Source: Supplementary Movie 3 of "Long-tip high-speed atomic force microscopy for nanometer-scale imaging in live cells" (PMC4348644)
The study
The authors attach a very long (~3 µm), thin carbon tip to a soft cantilever of a high-speed atomic force microscope (AFM), and use it in tapping mode to film the surface of living mammalian cells and cultured neurons, including during treatment with drugs or ligands.

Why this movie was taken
Growth factors and hormones are known to regulate membrane dynamics, so the edge of a COS-7 cell was filmed without and with insulin. Cells were serum-starved for about 1 h beforehand. Left panel: control. Right panel: the same cell after insulin (20 µg/mL); the delay after addition is not stated. Images are surface topography, not fluorescence; the orange scale presumably shows height (brighter is higher), but no colour bar is given. mEGFP served only to locate the cell. Each image is scanned line by line, 10 s per frame; the printed clock runs from 0 to 710 s in both panels. Scale bar 2 µm; each panel is about 10 µm wide.

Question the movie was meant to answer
How does the leading edge of the cell behave over time, and does its behaviour differ between control and insulin?

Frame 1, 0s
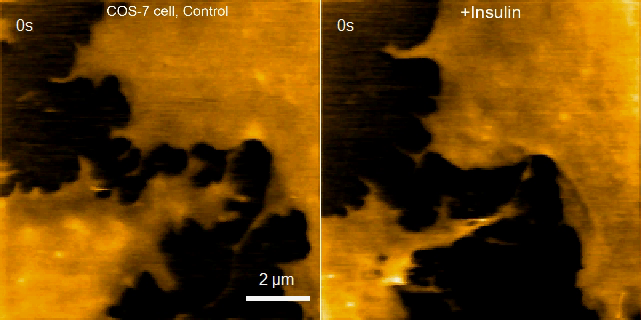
The cell is meeting the glass through a thin, flattened margin whose outline reflects a contest between protrusion and retraction. From other work, branched actin built by Arp2/3 pushes the membrane outward, while membrane tension, actin rearward flow and myosin II pull it back, and adhesions decide where it holds. Insulin receptors can tip this balance through PI3K, PIP3 and Rac, which switch on the WAVE complex and thus Arp2/3. Serum starvation should have lowered that pathway's activity, and 20 µg/mL is high enough to engage IGF-1 receptors too. The test is whether the edge then advances, ruffles or turns over differently.

In the control, a broad sheet faces a second lobe, or perhaps a neighbouring cell, across bare substrate. Rounded bays separated by pointed cusps scallop both margins, and thin strands cross the gap. This suggests membrane that pulled back between retained adhesions, leaving retraction fibres, though one frame cannot show direction. In the insulin recording the bays and bridging strands persist, the lower gap is wider, and a faint, lower crescent borders the main sheet, probably a very thin lamella. Because the delay after addition is unknown, these starting differences cannot yet be credited to insulin.

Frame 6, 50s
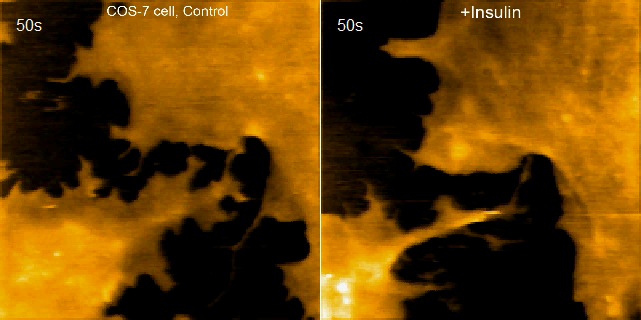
In the insulin recording the cell is now remodelling its edge in both directions at once. The main sheet advances modestly: it fills the notch beside a pointed cusp, thickens the tapering finger above, and moves its far margin outward by a few tenths of a micrometre as the low crescent becomes less distinct. Branched actin probably pushes membrane between existing adhesions here. The facing lobe instead pulls back on its lower side, its ragged edge becoming a smooth concave arc with thin strands left in the cleared bay. Such arcs suggest actomyosin tension between anchored points, and the lobe's height increases behind the arc, as if material is gathering there. Two pits near that edge vanish between 10 and 20 s, either sealed or absorbed into the remodelling membrane.

The control edge is quieter, though not static: the facing lobe widens a bridge to the main sheet, partitioning the gap. The insulin recording looks more active, but 50 s cannot separate a drug response from local variation.

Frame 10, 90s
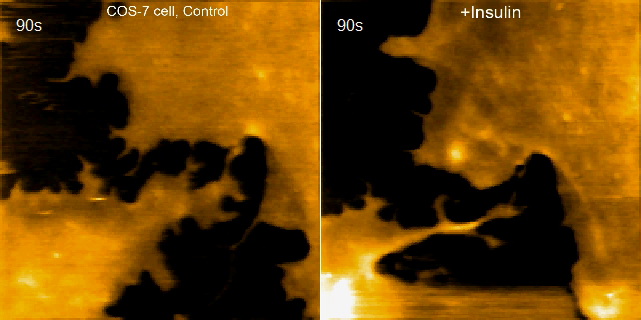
In the insulin recording the main sheet concentrates its advance into one local protrusion. A margin that was nearly straight bulges about 0.5 µm toward the facing lobe, and roughly half of that gain comes in the last 10 s, giving a blunt point. This suggests a local burst of Arp2/3-driven actin assembly, with neighbouring stretches held back by adhesions or tension. Behind the edge, a diffuse rise condenses into a compact, taller peak beside a shallow depression, perhaps actin or membrane gathering into a small dorsal ruffle; topography cannot tell which.

The facing lobe keeps retracting: its concave bay cuts about 0.5 µm deeper, and the arm above it loses width, leaving slender side branches, probably where adhesions still hold. The material abruptly filling the lower gap begins at a straight scan line, so it is a height-tracking error, not protrusion.

The control reshapes only small bays and keeps its bridges. The contrast is growing, but the insulin recording shows protrusion and retraction together, not uniform spreading.

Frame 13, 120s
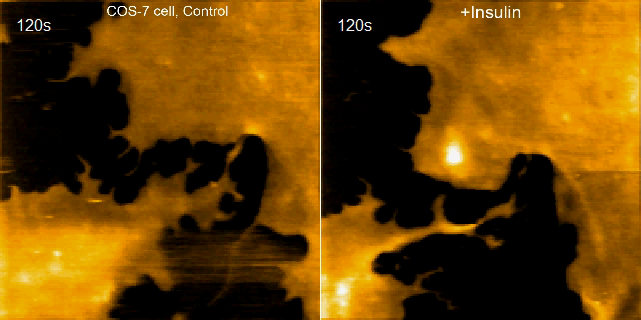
In the insulin recording the main sheet turns its pointed protrusion into a broad front. The tip hardly gains ground, but the flank away from the notch catches up by about 0.4 µm, mostly by 110 s, until the edge is nearly straight. Actin assembly has probably spread sideways while the tip stalled under tension or lack of new adhesion. Higher up, the finger fills in at its base and becomes a wedge.

On the protrusion's other side the membrane gives way: the small opening beside the notch merges with it, leaving a thin strand, so advance and retraction sit within a micrometre.

The dorsal peak first elongates, then rises sharply by 120 s without travelling, while the nearby depressions fade. Its fixed position makes a rearward-moving ruffle less likely; a local actin-rich bulge or an organelle pushing up from below would fit.

The lower gap is open again at 100 s, confirming the tracking error, and the facing lobe's retraction has slowed. The control loses a little ground instead: a bridge thins and one upper bay of its main sheet deepens by about 0.1 µm. Its streaked lower gap is another tracking error.

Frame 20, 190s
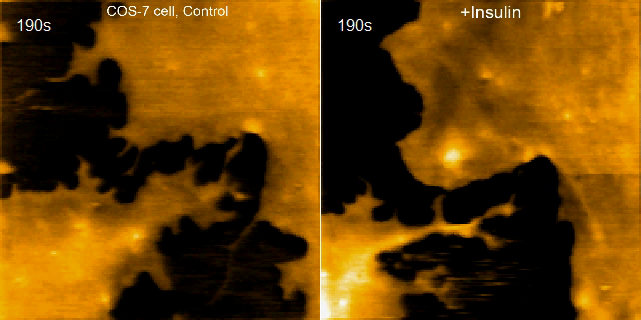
In the insulin recording the main sheet keeps spreading overall, and only the front beside the notch begins to give way. The outer margin leads: it fills the bay beneath the finger by nearly 1 µm and carries the corner out by about 0.3–0.4 µm, smoothing the scallops as the sheet just behind becomes lower. The visible sheet is now about 5 µm² larger than at 0 s, a net advance and not just exchange of ground. Arp2/3-driven assembly has probably shifted to this side, where new adhesions may be holding.

The notch opening that had given way is first resealed by 160 s. Its margin then thickens into a raised rim around 170 s, and by 190 s the adjoining front has withdrawn about 0.3–0.5 µm, turning the straight edge oblique. A weakly attached lamellipodium that lifts and folds back would give such a rim, though adhesion is not visible here.

The dorsal peak is broadest near 130 s, changes shape in place and is much smaller by 190 s. Such a lifetime favours a transient actin or membrane bulge, without excluding an organelle.

The control does the opposite slowly: its upper bay deepens smoothly by about 0.25 µm, while the rest of its outline changes little.

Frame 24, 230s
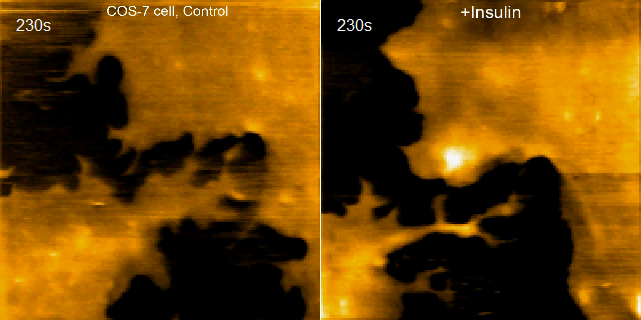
In the insulin recording the main sheet stops spreading and begins to lose area, about 1 µm² by 230 s. The upper outer margin still gains about 0.4 µm until 210 s and then starts back. Around the corner the margin withdraws by up to 0.6 µm after 210 s, leaving a pointed cusp behind, probably a retained adhesion.

The front retreats where its rim had thickened: between the peak and the notch it thins and withdraws about 0.4 µm, mostly after 210 s, carving a concave bay. Below the peak it pulls back about 0.2 µm, then pushes out again by 220 s as a blunt lobe. Contractile tension or weakened adhesion probably draws the bay inward, while local actin assembly restores the lobe.

The dorsal peak sinks further to 200 s but does not vanish, rises again from 210 s and is broad and tall by 230 s, with a raised band extending toward the bay. Its regrowth in place suggests a site that repeatedly gathers material, or an organelle beneath. Membrane and actin from the retreating edge may feed it.

The control's upper bay deepens a little more. Its strand fades, and a channel beside the main sheet fills abruptly at 230 s, but that scan is streaked, so closure is unconfirmed.

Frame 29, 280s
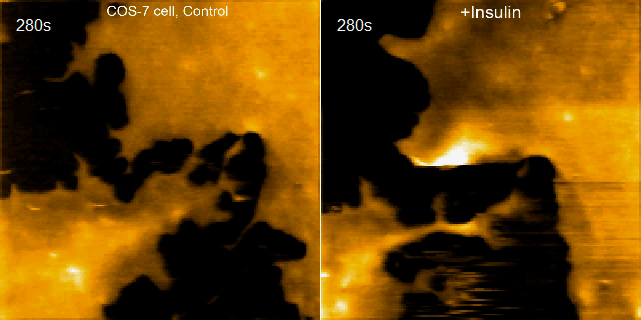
In the insulin recording the main sheet contracts along both its front and outer margin, losing about 1.6 µm² in 50 s, while the front collapses inward below the dorsal peak and heaps up. The lobe first loses its flank nearest the notch. Then, from 260 to 270 s, what remains withdraws about 0.5 µm, while the peak lengthens into an oblique ridge that reaches a tall rim at the edge. Loss of ground together with gain of height suggests that a weakly anchored lamellipodium lifted and folded back as a ruffle, making an isolated organelle a poorer explanation. However, the new edge lies parallel to the scan lines, so tip drag or tracking error may exaggerate its straightness and the abruptness of the loss.

The outer margin retracts too, by up to about 0.7 µm just below the finger, undoing more than half of the advance made there by 210 s and leaving a slender finger again. Losses on two sides at once suggest a sheet-wide rise in tension or drop in actin assembly. Thin membrane refills part of the front's bay only briefly, by 240 s.

The control barely changes apart from its slowly deepening upper bay. Its channel reopens by 240–250 s and its thin strand is visible again, so the apparent closure and strand loss at 230 s were scan artefacts.

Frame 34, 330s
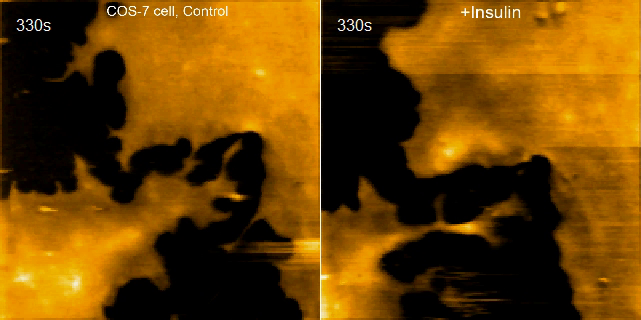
In the insulin recording the main sheet reverses its collapse: the folded edge subsides while thin membrane spreads out ahead of it. From 290 to 300 s the tall rim compacts into a mound, which shrinks almost in place and by 330 s is a low bump set back from the edge. Meanwhile the corner below regains about 0.4 µm, mostly after 310 s. Probably the ruffle's actin is disassembling and its membrane relaxing, as Arp2/3 builds a new lamellipodium. Some of this gain could be thin membrane that the tip had missed beside the steep rim, so the earlier loss may have been overstated.

The outer margin also advances, filling the bay beneath the finger by up to 1 µm and broadening the finger into a wedge, though the corner near the mound blunts. The facing lobe mostly holds.

The control is not inert: membrane progressively shortens one lower bay by about 0.4 µm before streaks obscure it. The insulin recording still shows larger, reversible edge turnover.

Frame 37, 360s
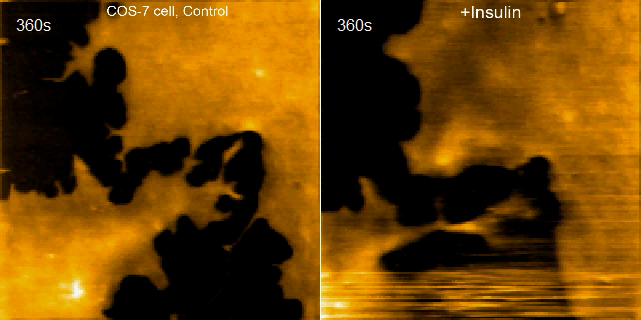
In the insulin recording the main sheet is undoing part of its recent spread, while the raised material behind its front shifts toward the edge. The wedge filled beneath the finger empties again: membrane there withdraws about 0.5 µm, most clearly from 350 s, leaving a slender finger. Newly spread membrane has probably not formed lasting adhesions, so actomyosin tension or a drop in actin assembly can quickly reclaim it.

The mound does not simply keep subsiding. It elongates toward the margin at 340 s, and by 350 s its summit lies about 0.3 µm nearer an edge that barely moves. This looks like height redistributing along a ridge, and is not what rearward actin flow carrying a ruffle would do. The adjoining bay deepens slightly, then partly refills.

Tracking streaks fill the lower gap, so the apparent advance of its margin is uncertain. The control keeps its outline and bridges, and its lower gap is open again once the streaks clear.

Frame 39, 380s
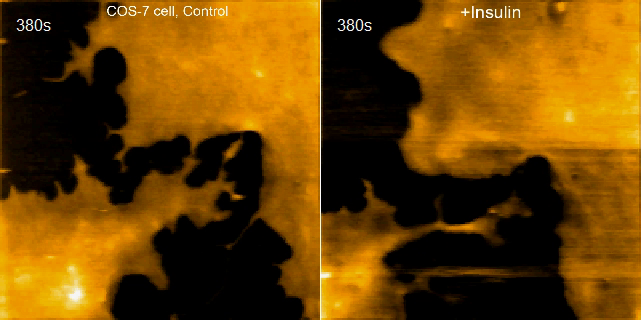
In the insulin recording the main sheet resumes protruding on two sides while the raised mound behind its front flattens. Thin membrane refills the bay between mound and notch, gaining 0.3–0.5 µm, mostly by 370 s, until the front is nearly straight. The outer margin also advances about 0.3–0.4 µm just above the corner and by about as much near the finger's base, leaving a pointed indentation between them. Renewed Arp2/3-driven assembly at both sites is probable.

Meanwhile the mound loses height and broadens, and its summit shifts only about 0.2 µm away from the edge, partly reversing its earlier approach. Reserve membrane and actin from the ruffle may feed the spreading front, but the simultaneous changes do not prove transfer. The height step across the sheet follows a scan line, so the taller-looking upper region is not evidence of thickening.

The facing lobe's arm now ends in slender, partly separated branches, and its lower gap is largely clear again, so the earlier apparent margin advance was largely artefact. The control keeps its outline.

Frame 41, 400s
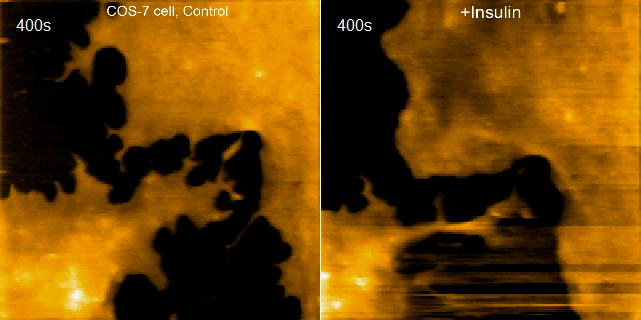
In the insulin recording the main sheet shifts its protrusion to the outer margin while the old fold behind the front relaxes. Membrane fills the indentation beneath the finger by about 0.4 µm, mostly after 390 s, and the margin just above the corner advances about 0.3 µm. The corner itself withdraws and becomes oblique. Arp2/3-driven assembly probably continues on the outer side while support is lost at the corner.

The mound is still distinct at 390 s but has merged into a low, broad rise by 400 s. The ruffle's actin is probably disassembling, and its slack membrane may supply the spreading margin. The shallow depression farther back also widens, though line-to-line height offsets limit that reading.

Beside the notch the front recedes by only 0.1–0.2 µm, leaving a small remnant, perhaps where an adhesion holds. The facing lobe seems to refill the end of its bay by 0.3–0.4 µm, beginning before streaks cover the lower gap, so only the early part is credible. The control keeps its outline.

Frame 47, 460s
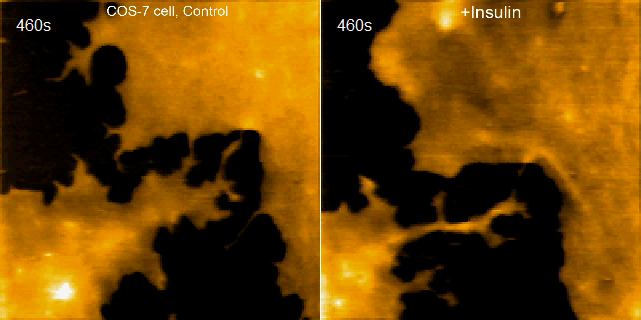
In the insulin recording the main sheet redistributes its outer margin, protruding beside the finger while retracting nearer the corner. The upper stretch swells into a broad lobe: the finger's tip gains about 0.3 µm and the bay beneath it fills by up to 0.9 µm, mostly after 440 s, with a marked rise in height by 460 s. Below it, membrane that had recently filled in withdraws about 0.5–0.7 µm, mainly from 410 to 450 s, leaving scalloped bays separated by a cusp, which probably marks a retained adhesion. Gain and loss nearly cancel in area. Local Arp2/3-driven assembly and loss of support could coexist within a micrometre; transfer of membrane between them is possible but unproven.

The corner's brief advance at 410 s is also reclaimed. Around the notch, a raised rim appears by 430 s and extends as a curved ridge by 450–460 s, consistent with a ruffle or contractile actin arc. A separate tall body grows or enters within the sheet behind the new lobe, near the field boundary.

In the control, some facing-lobe scallops fill in, but the outline largely persists. Its lower bay and nearby peak shift together, so drift may explain that apparent retraction.

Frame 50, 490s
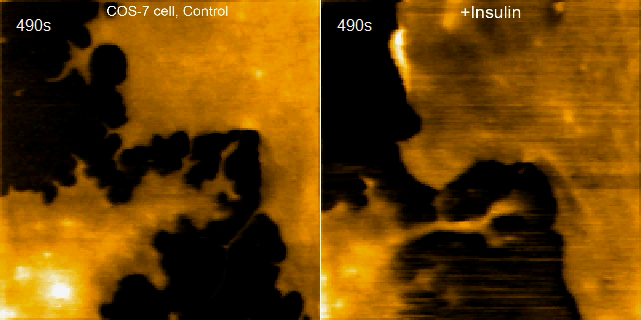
In the insulin recording the main sheet loses its upper outer protrusion while building a new one at the corner. The upper lobe gains another 0.2–0.3 µm by 470 s and then stalls. By 490 s it has withdrawn nearly 1 µm to a tall, narrow rim. An abrupt break already crosses its upper part at 480 s, so the collapse may have begun during that scan. Loss of ground with gain of height again fits a weakly anchored lamellipodium folding back as a ruffle, although the tip's response to a steep wall may exaggerate the rim.

Meanwhile the corner swells into a rounded lobe by 480 s, then tapers toward a strand from the facing lobe. It gains about 0.4 µm, probably through local Arp2/3-driven assembly. The bay between the two sites barely moves, suggesting a retained adhesion there.

The curved ridge around the notch fades, and tracking streaks obscure the lower gap. The control keeps its outline. In the insulin recording loss slightly exceeds gain here, so this interval shows turnover, but the sheet remains well beyond its starting outline.

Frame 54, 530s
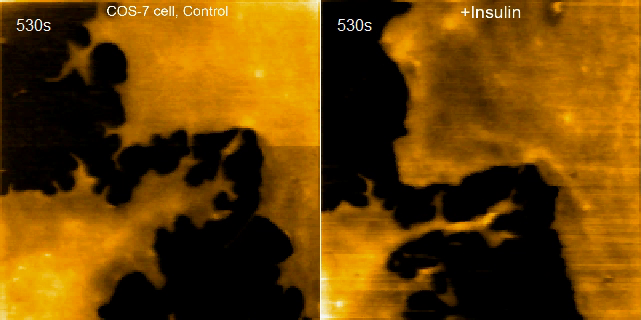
In the insulin recording the main sheet rebuilds its collapsed outer margin, repeating the fold-and-respread sequence seen at 280–330 s. By 500 s thin membrane reappears beyond the tall rim. The rim then shrinks almost in place and is a low, broad rise by 530 s, probably as the ruffle's actin disassembles and Arp2/3 builds a new lamellipodium ahead of it. Some of that early gain may be membrane the tip had missed beside the steep wall.

Recovery is not uniform. The rim's lower end withdraws another 0.4 µm by 510 s and regains it mainly at 530 s, while the old bay below fills by about 0.6 µm by 510 s. The indentation thus migrates along the edge before flattening, weakening my idea that a retained adhesion fixed the bay.

The tapered corner broadens into a square front, gaining 0.2–0.4 µm on its flanks while its tip stalls, and a raised rim re-forms at the notch. The control outline persists; its height steps are scan offsets.

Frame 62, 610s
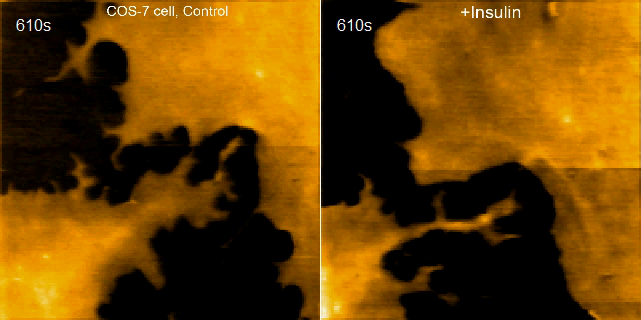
In the insulin recording the main sheet first completes its outward spread, then gives ground on both sides of a cusp that stays put. Until 560 s the outer lobe's tip advances about 0.3 µm and the margin beneath it fills by up to 0.8 µm, bringing the sheet to its largest area so far at about 550 s. Part of that new membrane, about 0.3–0.4 µm, is then withdrawn.

From 560 s the margin just above the cusp retreats steadily, carving a rounded bay about 0.5 µm deep by 610 s, while the corner below pulls back about 0.3–0.4 µm. A site that holds while its flanks retract probably marks an adhesion bearing actomyosin tension, so the shifting bay at 530 s does not rule out fixed anchors.

The corner first narrows to a point as the front beside it recedes. A tall peak builds there at 560–570 s, then subsides by 600 s as thin membrane refills some of the lost front. This third gain-and-loss of height at a retreating edge fits a brief ruffle that folds and relaxes.

The far side of the lower gap retracts about 0.3 µm near the field boundary, mostly by 600 s. The control changes only small bays.

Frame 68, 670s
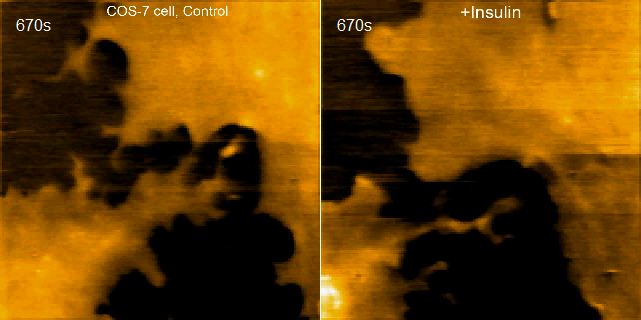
In the insulin recording the main sheet changes the shape of its edge more than its area. Its outer lobe advances about 0.4 µm, steadily from 630 to 670 s, and its tip grows taller, while membrane just beneath it pulls back by a slightly smaller amount before partly recovering, leaving a squared shoulder. The front between corner and notch also withdraws about 0.3–0.4 µm after 630 s into a smooth arc. Local actin assembly at the lobe and tension between held points at the front probably coexist here. Beside the notch, a low patch becomes clearer as the membrane there thins. The far side of the lower gap retracts another 0.3 µm or so near the field boundary.

The facing lobe respreads: its spike broadens into a triangle by 630 s, and membrane fills the inner end of its bay by about 0.5 µm after 650 s. Nearby landmarks hold, arguing against drift.

The control also remodels. A slender projection within the gap rounds up into a compact, taller body and loses its connection below, which fits retraction of weakly anchored membrane. Local folding therefore does not require insulin; what differs is how much of the edge takes part.

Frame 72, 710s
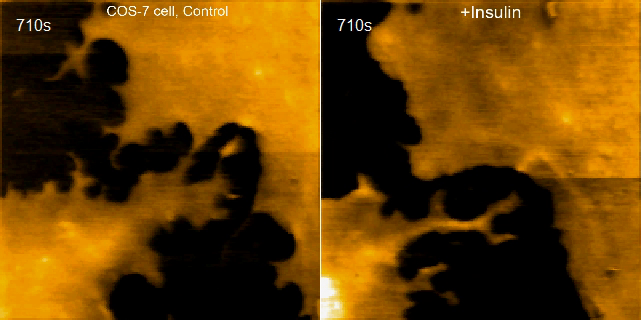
In the insulin recording the main sheet keeps trading ground along its edge without a net surge. The outer lobe gains a little by 690 s, then withdraws about 0.2 µm and flattens, while its squared shoulder softens into a slope. At the notch, thin membrane advances about 0.3 µm and rounds the corner, bordered by a raised arch, distinct at 690 and 710 s. An actin arc or ruffle behind a new lamella would fit, though a moving scan offset alters the patch's apparent height. The facing lobe's triangle shrinks back to a spike, reversing its recent spread, and the tall body at the field boundary enlarges.

The control mostly fills one lower bay margin by about 0.3 µm and shows a faint strand, probably a retraction fibre.

Over the full movie, the insulin recording shows two things: a net spread of the main sheet by about 5 µm², nearly all of it in place by 180–200 s, and repeatedly reversed protrusion, ruffle-like folding and retraction on top of it. The control sheet instead lost a little ground, mainly at one upper bay. Both suit Rac-driven actin assembly, but one cell, with unknown insulin timing, cannot prove causation.

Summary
The flattened margin of this COS-7 cell advances where membrane is pushed outward, probably by Arp2/3-branched actin, and retreats where tension exceeds adhesion. In the insulin recording, the main sheet spread almost continuously for about 180–200 s, gaining roughly 5 µm² as its outer margin and front advanced. Both then gave way, and about half of that gain was lost by 280 s as the front folded into a tall rim. A dorsal peak behind the front had risen, shrunk and regrown by 230 s. The front respread by 330 s, and the outer margin folded and respread again at 490–530 s. The sheet was largest near 550 s. A smaller peak rose and subsided at the corner at 560–600 s. The facing lobe mainly retracted early, leaving an arm and strands.

The main sheet therefore ended about 5 µm² larger, with the outer margin up to 1.5 µm or more farther out beneath the original finger. The control kept most of its outline, but one upper bay of its main sheet deepened slowly and one way by about 0.9 µm, after allowing for a drift of about 0.3–0.4 µm.

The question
The movie answers this partly. It shows clearly that the edge behaves differently in the two recordings. The control changes slowly, and its main sheet loses a little ground. With insulin the main sheet makes a clear net advance early, then holds that gain while stretches of its edge advance, fold, retract and respread within tens of seconds (190, 260–330, 490–530 and 560–610 s).

Insulin signalling through PI3K and Rac would explain this, but the movie cannot establish it. There is one cell, the delay after insulin is unknown, the starting edge differs, and no vehicle addition or continued untreated recording is shown. Another COS-7 edge in the same study, filmed as the control before cytochalasin D, also forms tall ridges and shifts its margin without added insulin, so ruffling alone is not specific to the hormone. Tracking streaks also make the lower gap unreliable in several frames, including 360 s.

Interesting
First, retreating edges gained height and then respread within roughly 40–60 s. Folded lamellipodia could hold reserve membrane for the next protrusion. I am fairly confident of the sequence in two episodes, but not of the transfer. AFM combined with membrane and actin markers, with and without Arp2/3 inhibition, would test it.

Second, the dorsal peak regrew at nearly the same place before the front folded. It could mark a recurrent actin site that primes ruffling, or an organelle. Confidence is low, with one example. Imaging actin, PIP3 and organelle markers at the peak, over many events, would separate these.

Third, the control's upper bay deepened smoothly and then slowed, with about two-thirds of the change done by 240 s. Surface landmarks drifted the same way, but by far less than the bay moved. Such slowing retraction could be a margin relaxing toward a stable arc between anchors, and could reflect starvation, weak adhesion or repeated tip contact. Confidence is good for the movement and low for the cause. Optical imaging of fed and starved cells, with and without scanning, plus paxillin labelling, would help.

